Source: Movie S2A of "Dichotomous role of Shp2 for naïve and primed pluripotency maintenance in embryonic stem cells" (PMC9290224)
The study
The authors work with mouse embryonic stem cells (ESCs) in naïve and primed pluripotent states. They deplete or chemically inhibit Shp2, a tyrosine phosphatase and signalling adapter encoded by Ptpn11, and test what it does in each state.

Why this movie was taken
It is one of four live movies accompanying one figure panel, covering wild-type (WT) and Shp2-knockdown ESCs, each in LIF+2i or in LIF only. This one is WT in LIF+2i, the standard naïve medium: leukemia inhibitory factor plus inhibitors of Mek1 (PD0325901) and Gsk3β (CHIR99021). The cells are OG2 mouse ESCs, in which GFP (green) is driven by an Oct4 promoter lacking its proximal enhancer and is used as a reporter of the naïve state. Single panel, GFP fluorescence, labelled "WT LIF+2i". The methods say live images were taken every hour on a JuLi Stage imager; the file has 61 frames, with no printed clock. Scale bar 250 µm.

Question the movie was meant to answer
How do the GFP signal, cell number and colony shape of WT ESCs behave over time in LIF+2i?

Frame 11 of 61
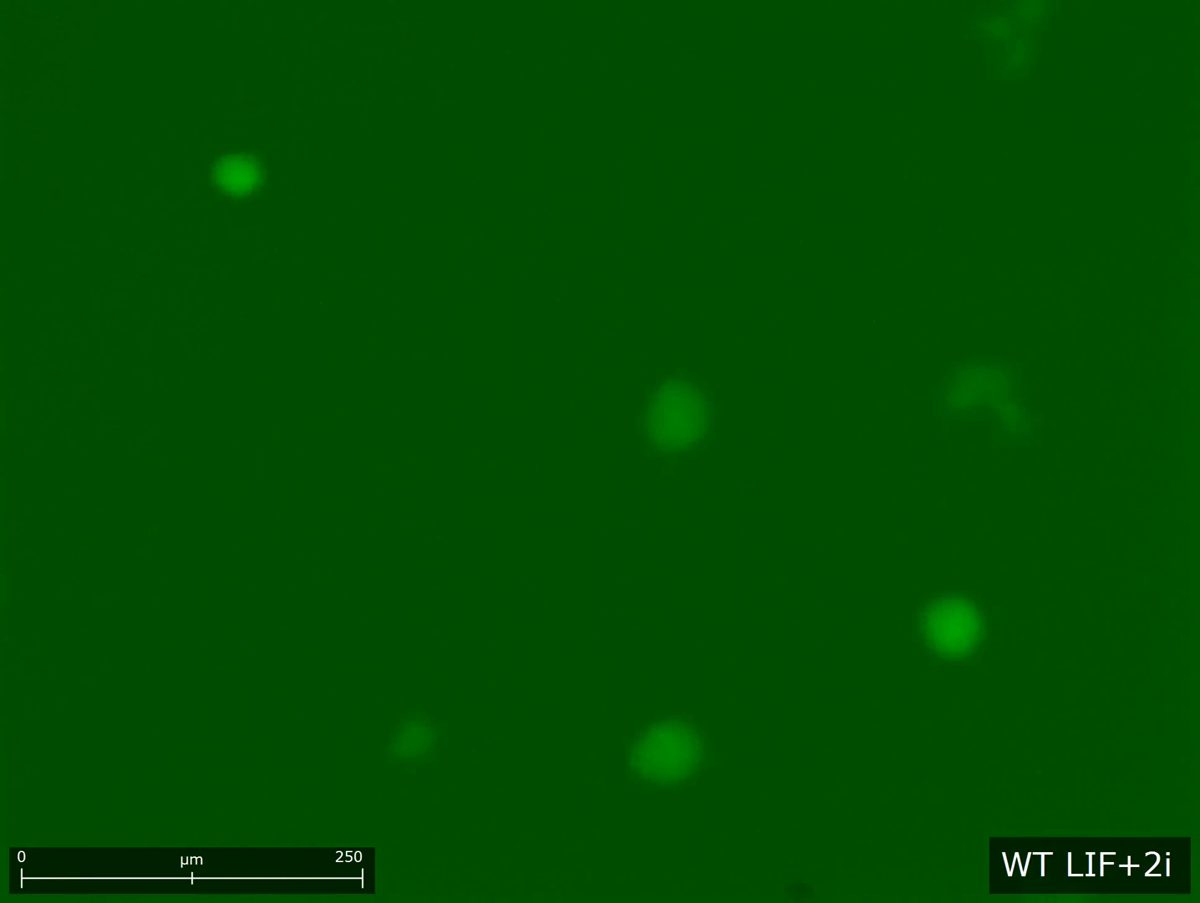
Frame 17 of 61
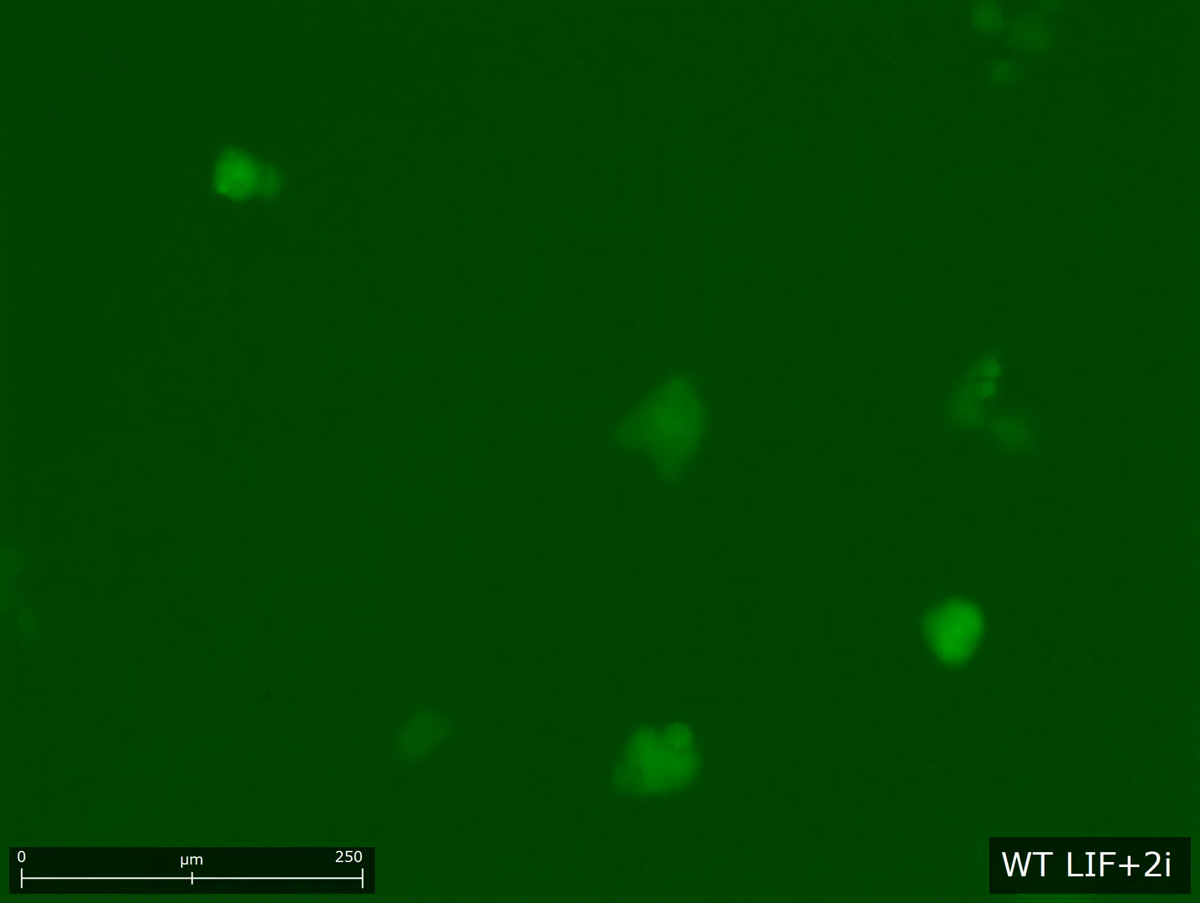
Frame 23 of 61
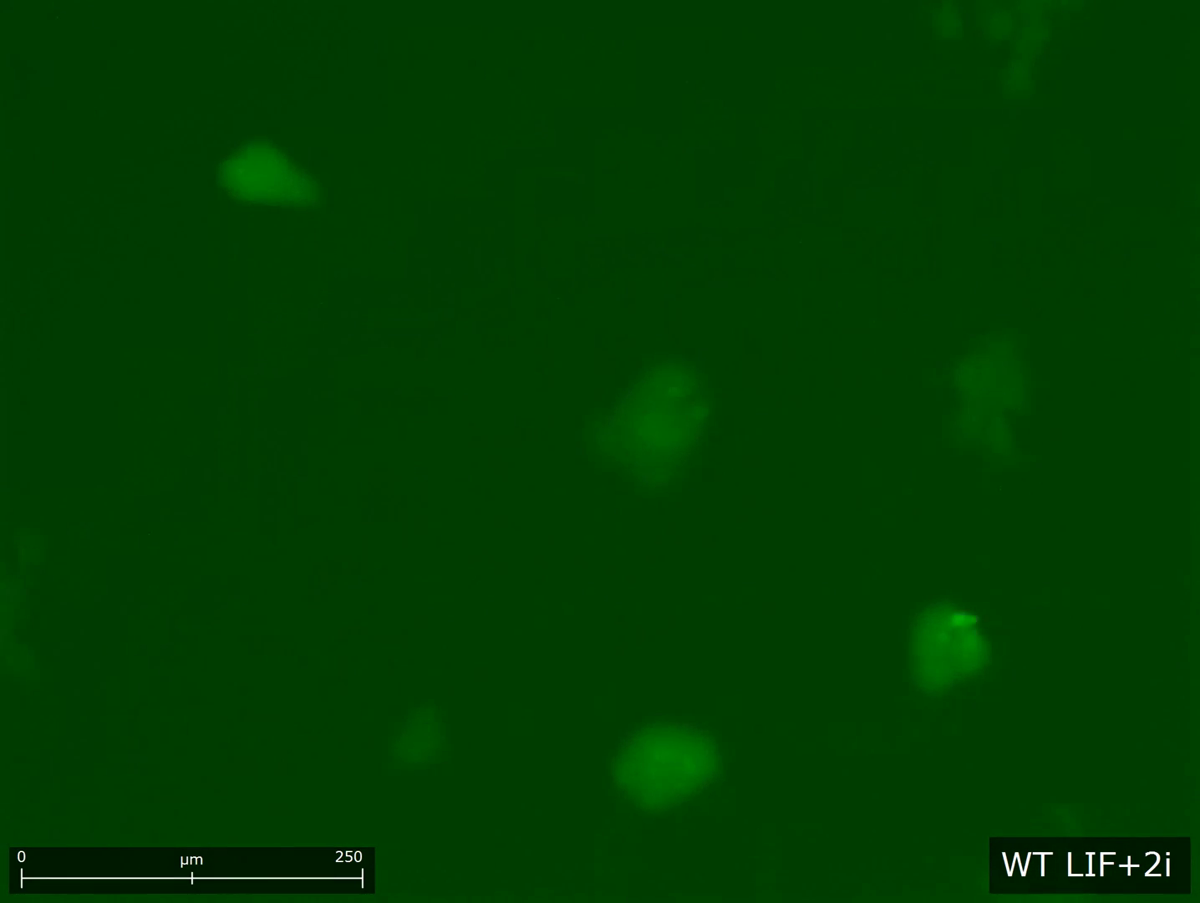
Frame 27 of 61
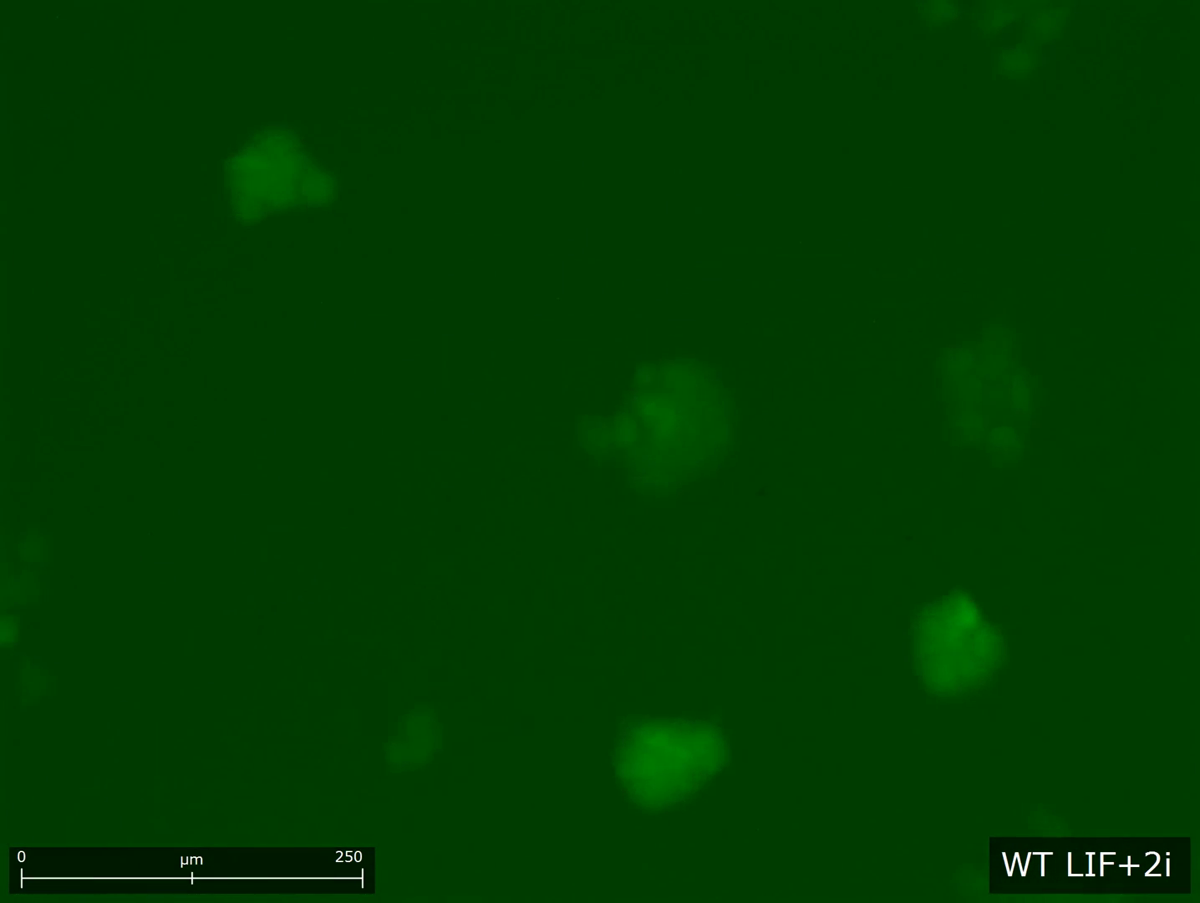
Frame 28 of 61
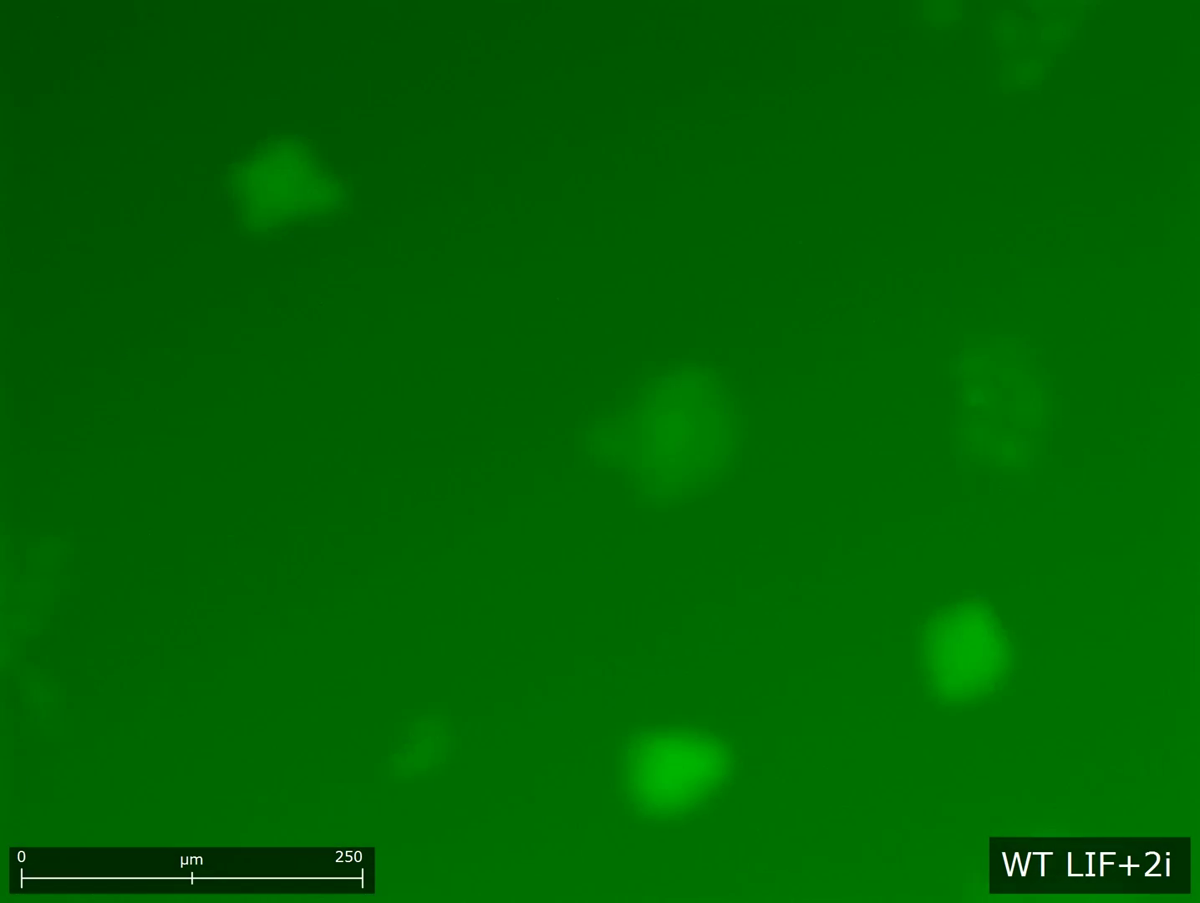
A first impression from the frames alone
Compact-bright and flat-faint colony states persist side by side in the same medium. The right-hand patch is faint and spread by frame 11 and remains so to frame 61, while the brightest colony stays compact and GFP-rich. The difference lasts about 50 h, presumably several divisions, under the same LIF+2i. 2i is known for making ESCs more uniform, so stable clonal differences in adhesion, reporter level or naïve state would be notable. Thickness alone could account for much of the brightness difference, but would leave the lasting shape difference unexplained.

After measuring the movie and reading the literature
Bright compact and faint flat colonies grow side-by-side
In one dish of mouse stem cells a tight bright colony and a spread faint colony differed for about two days; spreading explains much of the general brightness range, and in the few cells that could be measured the brightest colony also seemed to hold more fluorescent protein per cell.

Some things cannot be tested here: naive state, adhesion, ploidy and inheritance. The per-cell result below could not be repeated in two other movies, because too few rounded cells were measurable.

Mouse embryonic stem cells in LIF+2i are expected to form fairly uniform domed GFP colonies. The first reader saw a tight bright colony and a faint spread patch persist together and suggested stable clonal states.

The contrast is real for this one pair. With equal area at frame 11, the compact colony is 2.65 times brighter per pixel; the ratio reaches about 4.5 at frame 41 and falls to about 1.5 at frame 61. The patch is more ragged. So the difference lasts but is not constant, and the other colonies lie in between.

Thickness is the obvious cause. As a geometry-matched test I measured rounded, mostly mitotic-looking cells. In the compact colony, 4 of 5 held more GFP than any of 37 such cells elsewhere; 1 of 5 was ordinary. The median excess over the patch was 1.95 to 2.75-fold over overlapping settings. The weaknesses are that three of the five lie on neighbouring-colony light, they share no frame with the patch cells, the frame-41 same-frame cells failed the shape filter, and the comparison with the bottom colony was not significant (p=0.063). The bottom colony looks bright but its four cells resemble the patch's, so its brightness is stacking.

A second WT LIF+2i movie shows one loose colony beside three compact ones. It is about half as bright per pixel but has total GFP within their range at 10 of 11 frames, allowing for saturation. The compact ones loosen near the end. A brightfield movie also shows mixed shapes, by eye. WT in LIF only is nearly all loose; Shp2-depleted colonies are smoother but still vary in brightness.

The best reading is that sibling colonies spread to different degrees, so flat ones look faint, and that one colony may also hold more reporter per cell. A polyploid founder, transgene variation or higher reporter activity cannot be separated. The compact colony's slower GFP doubling over frames 5-45 nearly disappears over frames 29-45, which weakens the polyploid idea.

The paper shows this field in Fig. 2D and plots scattered GFP areas in Fig. 3C, without discussing colony differences in the passages read. Its flow data in LIF+2i form one peak, and its medium includes 15% serum on gelatin, so residual variation is unsurprising. Heterogeneity in 2i is already described for Nanog. Interest is modest.

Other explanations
- Thickness alone for this pair: 0.3. For: S1A totals about equal; bottom colony's cells ordinary; 1 of 5 compact rounded cells in the patch range. Against: 4 of 5 exceed all 37 others at similar size.
- More starting cells in the compact colony: contributory, 0.5. For: frame-1 area 3327 vs 1797 px. Against: does not explain rounded cells.
- Higher naive or reporter state in this colony: 0.25; as a general rule for compact colonies 0.1. For: GFP per diameter cubed 1.28-1.71x vs patch (1.20-1.89x vs all). Against: compact bottom and top-left colonies have lower medians; S1A loose colony has near-normal total GFP; single LIF+2i flow peak, although a rare clone could hide in it.
- Near-tetraploid or fused founder: 0.2, untested. For: about 2x GFP, diameter 1.08-1.22x, slowest GFP doubling over frames 5-45. Against: up to 2.75x exceeds 2x; sizes blurred; doubling over 29-45 nearly equals the patch's; tetraploid ESCs have normal morphology.
- Transgene copy or silencing difference: 0.2, untested.
- Focus, illumination or neighbour-light artefact in the per-cell excess: 0.2. The frame-41 same-frame cells agree in direction but failed the shape filter.
- Differentiation of the patch: 0.1, no marker; its cells match the middle and bottom colonies.

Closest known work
Nearest opened: PMC9290224 (source; passages, Methods, Figs 1-5): same field, mixed colonies visible in Fig. 2D and area scatter in Fig. 3C, not analysed as persistent differences.
- PMC5543144 (passages read): a small Nanog-low subpopulation persists in 2i/LIF, with fluctuations within a cell cycle. Same: residual heterogeneity in 2i. Differs: Nanog reporter, fast fluctuation, no colony shape in the passages read.
- PMC4544010 (passages read): Nanog-low cells in 2i+LIF, a subset spontaneously differentiated. Differs: RNA in single cells, no colony time-lapse.
- PMC4474668 (passages read): engineered tetraploid ESCs grow more slowly with normal morphology.
- PMC10392030 and PMC1762325 (abstract openings only): aneuploidy in prolonged 2i; ESCs kept single on E-cadherin stay pluripotent.
Left as new: only the measured, unreplicated hint that colony shape and per-cell Oct4-GFP vary separately among colonies in one medium.

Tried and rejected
- Per-cell test in S1A and S2B: fails for lack of cells. S1A compact colonies gave 1 cell (58.1k, saturated) vs 38 in the loose one (median 44.0k); S2B gave 2 and 1 cells in two colonies, 0 in three. No conclusion drawn.
- Patch cell counts 4, 8, 16, 25-26 (frames 9-17, 31, 43, 50) are blurred minimum counts; compact cells uncountable, so GFP per cell was not derived from totals.
- First spot measure mixed daughters, debris and colony light; replaced by shape-filtered cells and setting tests.
- Looser unfiltered-size set has overlapping quartiles: compact 12.0-38.9k, patch 6.7-15.9k.
- A check output stopped in S2C after frame 16.
- Polyploidy as the favoured explanation rejected: late doubling is nearly equal and the excess can exceed 2x.

